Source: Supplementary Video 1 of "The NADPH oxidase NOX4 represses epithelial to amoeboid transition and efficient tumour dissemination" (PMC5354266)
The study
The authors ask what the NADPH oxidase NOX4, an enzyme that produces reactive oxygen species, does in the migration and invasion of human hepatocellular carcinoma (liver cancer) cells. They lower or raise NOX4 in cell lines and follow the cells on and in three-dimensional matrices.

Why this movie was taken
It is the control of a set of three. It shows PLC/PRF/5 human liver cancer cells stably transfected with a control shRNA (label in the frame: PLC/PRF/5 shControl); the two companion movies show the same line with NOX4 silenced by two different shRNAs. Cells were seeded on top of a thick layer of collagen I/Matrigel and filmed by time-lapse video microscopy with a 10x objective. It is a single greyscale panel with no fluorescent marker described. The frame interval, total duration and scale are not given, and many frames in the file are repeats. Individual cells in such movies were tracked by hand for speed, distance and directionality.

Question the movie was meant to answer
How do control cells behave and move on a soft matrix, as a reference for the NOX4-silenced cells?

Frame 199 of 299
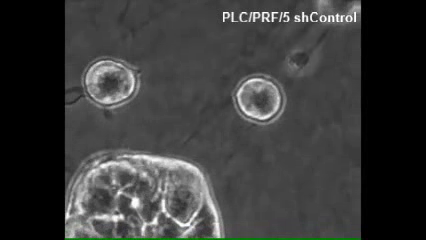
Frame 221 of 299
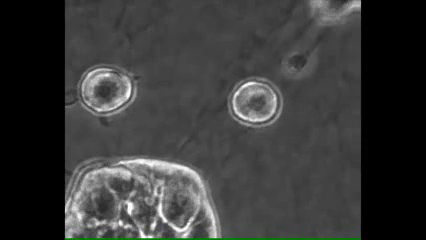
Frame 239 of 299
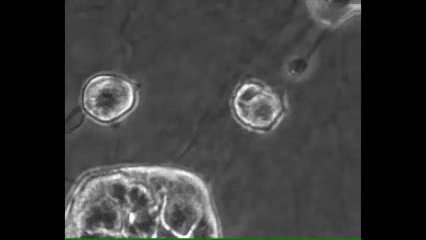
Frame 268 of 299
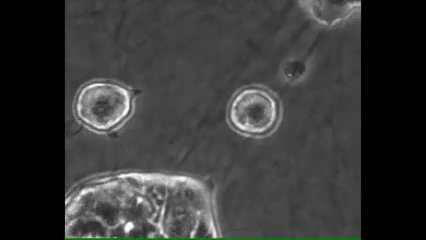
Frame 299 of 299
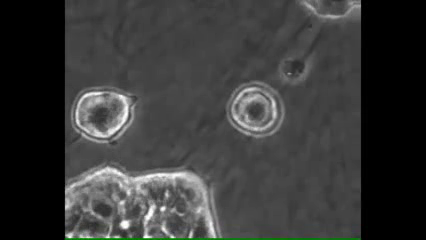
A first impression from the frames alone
The dented body jumps toward the island in one short step as the island's edge breaks, then stops. Seen: between the sheets at frames 273 and 281 the dented body moves toward the island by roughly 10 to 14 px, then barely moves by 299. The rounder body, the small dark body and the island's right-hand upper edge move only a few px in the same step. In this interval the island's taut margin gives way to a fringe and notch. Inference: a step followed by a stop, shared by some gel on the far side of the body, looks more like a local mechanical release or contraction in the matrix than crawling or smooth drift. The edge rupture and the jump could be one event, for example a tether slipping or an off-field cell pulling. Which came first is not resolved here.

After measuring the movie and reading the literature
Gel patch lurches as a cell cluster's edge creases
Once in the control movie, a broad patch of gel with a lone cell body on it lurches toward a liver-cancer cell cluster in the same image step in which the cluster's edge creases, and the body does not go back; what caused it cannot be told from this field.

The tests that would name the cause came out against my first reading or cannot be run. Bare gel does not move less with distance from the island, and the displacement vectors do not meet at the crease. There is no marker for force or cell death, no cut or inhibitor, and most of the island is outside the field. The cause is therefore open. It is also one event in one field.

What is seen is solid. A lone liver-cancer body sits on soft gel above a cell island. Between the images shown at frames 275-277 and 278-279 it moves 5.4 px toward the island relative to lower-right gel; its usual step is 0.6 px (SD 1.0). Smaller steps on either side bring the total to about 10 px, and it stays there. Relative to its neighbours this is the largest of the movie's 99 steps.

The gel moved too. Of 56 patches of bare gel, 21 moved more than 2 px in that direction and none the other way: 12 of 12 at upper left, 0 of 23 on the right. This excludes a stage jump and makes crawling alone very unlikely. The body nevertheless moved 1-2 px more than the gel closest to it, so carriage explains most, not all, of the step. In 37 other intervals the left-gel median passed 2 px once, so smaller gel steps occur.

In the image before the jump, a small tuft appears outside the still continuous island edge. The crease and bright fragments appear in the same image as the jump. The edge at the crease retreats about 6.5 px and later re-advances while the body stays.

I slightly prefer a collapse or contraction at the island edge (about 45%) because the edge breaks there at that moment. Recoil after a release off-field at upper left is nearly as likely (about 35%), since the upper-left gel moves as an almost uniform block. The first reader's "local mechanical release or contraction rather than crawling" is supported to that level; its specific versions are not separated.

None of the four other movies showed a comparable event in the intervals inspected, but only one has a part-island. The paper does not mention it in the passages read or Figure 3. The nearest known result is repeated, symmetric, reversible twitching of breast-cancer spheroids in collagen. What remains new is one unreversed, one-sided step with an edge crease. A caution, inferred: some tracked control motion may be gel transport.

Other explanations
1. Release of a tension or tether off-field above or upper left, letting gel recoil toward the island and perhaps buckle its edge (about 35%). For: upper-left gel moves as a nearly uniform block, displacement is not smaller far from the island, no return. Against: the tuft and crease appear at the island; the other end is off-field and cannot be checked.
2. Pull by the off-field part of the island or a cell to the left or below (about 12%). For: displacement fades to the right. Against: sideways motion of upper-left gel is slightly rightward (about +0.6 to +1 px).
3. Active step by A alone (about 3%) cannot move 12 of 12 distant gel patches, although it could supply the 1-2 px excess.
4. Stage jump, refocus or codec drag (about 3%). Against: 0 of 23 right-hand patches share it and patches far from any body track at 0.9-1.0 correlation. A shared jitter of 1-2 px exists and was subtracted.
5. Coincidence of an edge event and a gel slip (about 2%, low confidence, as n = 1).

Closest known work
PMC7192581 (opened), nearest: primary Luminal B breast-cancer spheroids in collagen twitch and move matrix in and out. Same: abrupt gel displacement beside a tumour cell cluster. Differs: symmetric, repeated, reversible and inside gel; here one-sided, single, not reversed, on top of gel, with an edge crease and a carried body. Those differences, in one event, are all that is left as new.
PMC6946139 (opened): matrix displacement rises with protrusion retraction in endothelial sprouts. Same: discrete event and gel step. Differs: no cluster-edge break.
PMC11069407 (abstract only): far-field matrix contracted toward glioblastoma spheroids.
PMC10008632 (abstract only): contractile forces open a hole in a smooth muscle sheet.

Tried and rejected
Stage jump: rejected, 0 of 23 right-hand patches move. Smooth motion: rejected by per-image tracks. Common sink of the vectors at the crease: tested, failed. Decline of gel displacement away from the island: first suggested by comparing body A with gel above it, but failed when only bare gel was used, so withdrawn as support. All-movie scan: the event is the main movie's top interval (0.15 of patches; 95th percentile 0.023), but Movies 2-4 reach 0.20-0.21, mapped mostly to cells or debris, with some scattered gel vectors in Movie 3; Movie 5 never exceeds 0.03.

